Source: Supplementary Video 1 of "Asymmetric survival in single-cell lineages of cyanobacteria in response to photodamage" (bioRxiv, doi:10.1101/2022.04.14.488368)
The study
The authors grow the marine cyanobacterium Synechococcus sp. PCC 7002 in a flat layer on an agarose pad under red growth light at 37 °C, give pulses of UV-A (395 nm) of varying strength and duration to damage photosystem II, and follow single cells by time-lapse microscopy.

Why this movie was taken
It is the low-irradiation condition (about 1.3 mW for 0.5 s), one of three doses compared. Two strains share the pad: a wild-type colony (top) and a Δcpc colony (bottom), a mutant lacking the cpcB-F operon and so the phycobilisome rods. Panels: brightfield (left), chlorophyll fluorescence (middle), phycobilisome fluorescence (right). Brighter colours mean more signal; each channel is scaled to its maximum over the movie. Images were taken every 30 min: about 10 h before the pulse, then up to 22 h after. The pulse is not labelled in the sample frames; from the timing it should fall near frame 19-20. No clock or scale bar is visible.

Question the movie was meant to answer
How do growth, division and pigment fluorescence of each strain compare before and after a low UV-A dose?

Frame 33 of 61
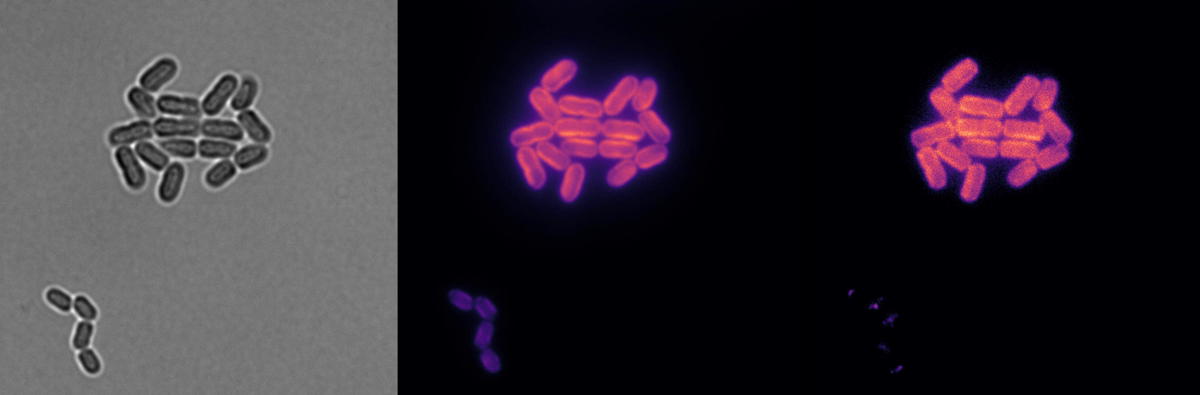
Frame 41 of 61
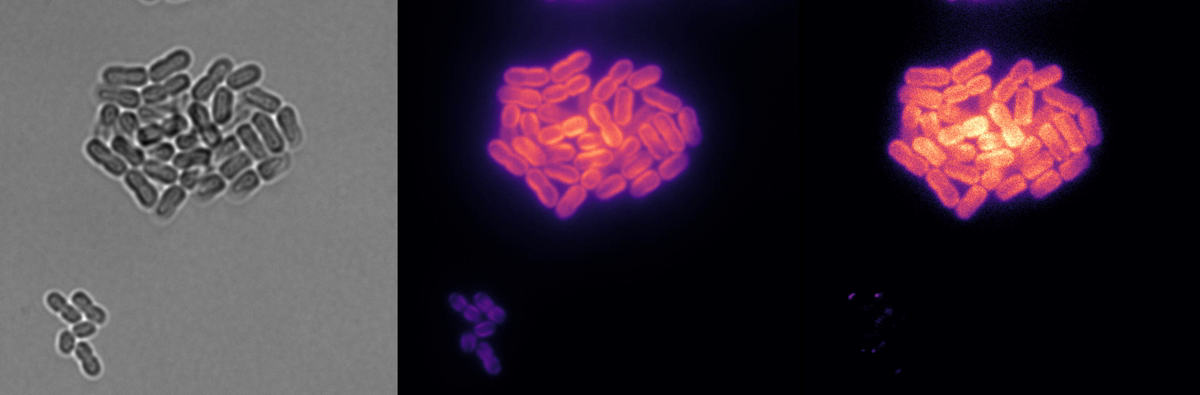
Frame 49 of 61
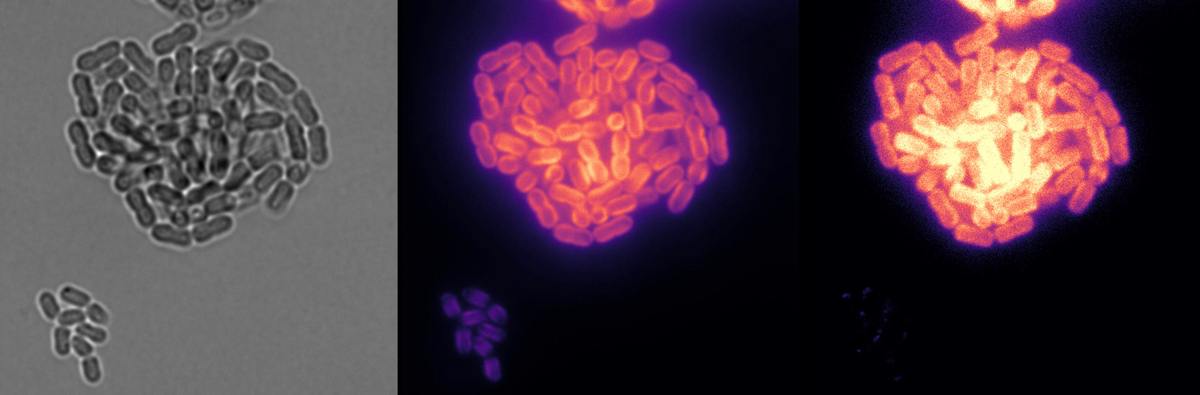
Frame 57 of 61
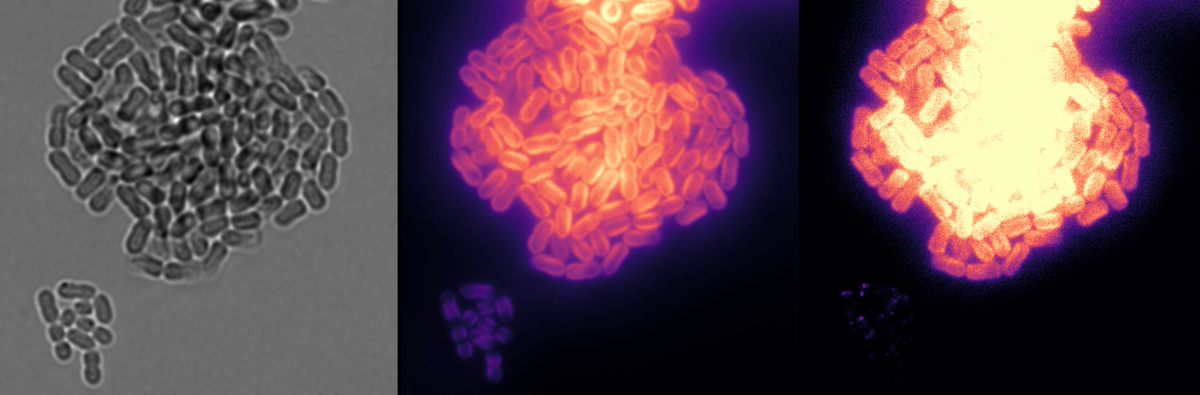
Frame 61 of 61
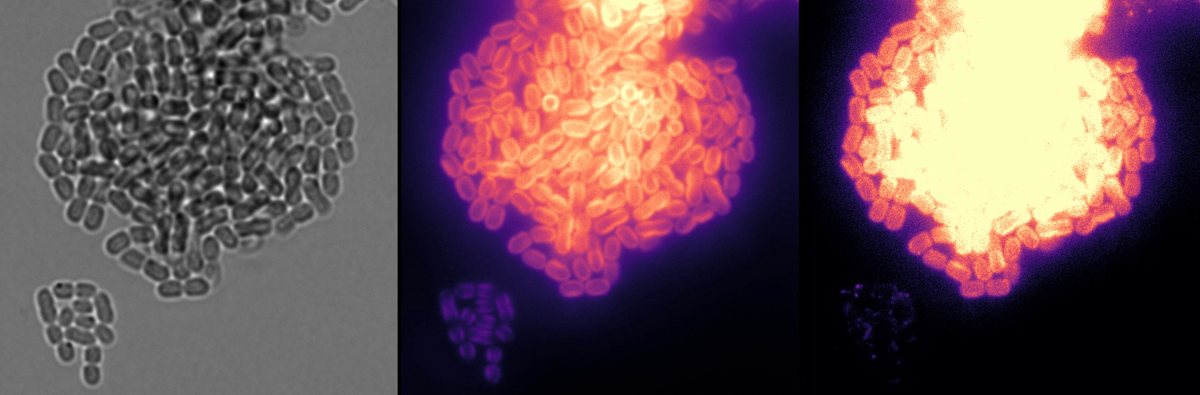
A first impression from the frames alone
Individual wild-type cells become strongly phycobilisome-bright beside dimmer neighbours. From frames 37-38 one or two interior cells brighten, and by frames 43-47 several sharply outlined cells are far brighter than cells touching them, including a dividing pair near the flank. Broad stray glow should not stop at a cell outline. Chlorophyll brightens less in the same area, although the channels are scaled separately. Cells lying on others could add light. Alternatively, squeezed cells may uncouple their phycobilisomes. As I recall, earlier work from the Cameron group on this species linked physical confinement to such uncoupling, an explanation the notes did not consider. The movie does not measure pressure or energy transfer.

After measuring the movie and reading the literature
Bright colony cells are probably stacked, not stressed
In one growing colony of cyanobacteria, some cells look much brighter than the cells they touch, but both pigment signals rise together, which points to light from cells lying above or below rather than a change in light-harvesting pigment.

The decisive test, a confocal z-stack, does not exist for this movie, so the cause is inferred. All numbers come from one colony.

The first reader saw wild-type cells inside the colony light up in the phycobilisome panel from frame 37, beside dimmer neighbours, and suggested that squeezed cells might uncouple their antennae. The bright cells are there. The claim that they are selectively phycobilisome-bright is not upheld.

I inverted the colour map, which fits magma closely, and compared the two channels at 22-29 signal peaks per frame. At frames 37-42 the brightest tenth exceed ordinary cells by 1.24-1.37 times in phycobilisome and by 1.23-1.34 times in chlorophyll signal. Their ratio is higher in bright cells in 7 of 8 frames, but by at most 6%. The panel looks selective because its floor blackens the dim mutant and its top clips from about frame 44.

Much of the difference sits in a pedestal. With local background subtracted, bright and dim interior cells are nearly equal in 5 of 7 frames (70 against 68 at frame 42) while pedestals differ by half (164 against 107); the match fails at frame 44 (86 against 68), and a bright cell's own halo adds to its pedestal. The one cell I tracked is bright at its lower end, in both channels, near where brightfield darkens as it pushes over others. It then elongates and divides.

Some measurements lean the other way. That cell's step is often steeper in phycobilisome than in the colony at large, and at frame 35 only phycobilisome rises along it. The ratio correlates with brightness (r 0.50-0.74), which the display floor could also cause. Brightfield darkness marks bright cells in some frames and not in others.

A positive control comes from Video 3, where one damaged cell in a single layer reaches a ratio of at least 2.41 against 1.33-1.84 around it; the paper shows such cells not dividing (Fig. 3b). Large uncoupling of that kind would have been caught. Weak uncoupling, or uncoupling that leaks equally into the chlorophyll channel, would not.

Separately, the ratio drifts upward across the whole colony, rim included (1.09 to 1.27), cause untested; Fig. 2d already plots a slow phycobilisome rise.

The paper says wild-type colonies become three-dimensional and stopped tracking at 24 h for that reason; central second-layer formation under agarose is known in E. coli (PMC4208374). I judge this an imaging effect of stacking, about 80% likely.

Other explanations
1. Pressure-induced phycobilisome uncoupling in particular cells (about 9% as main cause). For: crowded core; the small PBS excess above; the authors' earlier work (their ref. 18). Against: Chl rises nearly as much, the 2 cells followed by eye keep dividing, the step lies within 1 tracked cell; soft 0.5% agarose pad. Not excluded: uncoupled PBS emission could leak into the Chl channel and keep the ratio flat.
2. Delayed UV-A damage (about 3%). Against: in Video 3 one damaged WT cell in a monolayer has PBS 253 (saturated) with Chl 105 at frame 38, ratio at least 2.41 against 1.33-1.84 for neighbours, and Fig. 3b shows such cells not dividing. Only one cell was measured.
3. Display or saturation alone (about 3%): exaggerates, but the effect is present at frames 37-41 before clipping.
4. Real variation in pigment content per cell (about 5%): would raise both channels together, so the ratio cannot exclude it; the pedestal and the step within one cell speak against it.

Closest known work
PMC4208374 (opened, selected passages) is the nearest opened: E. coli microcolonies under agarose form a second layer near the centre for mechanical reasons, seen by confocal. Same geometry and central position; different species, no pigment measured. Source preprint 10.1101/2022.04.14.488368 (opened): three-dimensional WT colonies and true PBS brightening in arrested cells. Moore et al. 2020, Nature Microbiology (its ref. 18; no copy found; not opened): cited by the source for mechanically induced photodamage with a Chl rise before PBS. PMC4673099 (abstract opening only): uncoupled phycobilisomes contaminate chlorophyll fluorescence. Left as new: nothing biological; only a check that the bright cells nearly keep the colony's PBS/Chl ratio.

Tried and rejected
Brightfield darkness as a marker of overlap: inconsistent between frames, so used only with the tracked cell. Pixelwise slope as a stacking test: it drifts upward for the whole colony (1.06 at frame 30 to 1.53 at 48), so only within-frame comparisons were used. Watershed in Video 3 merges touching cells at frames 24-33, so only the separated bright cell at frame 38 is relied on. At frame 47 the pedestal test gives 67 vs 76, but clipping makes it unusable. The first script failed on a library version.

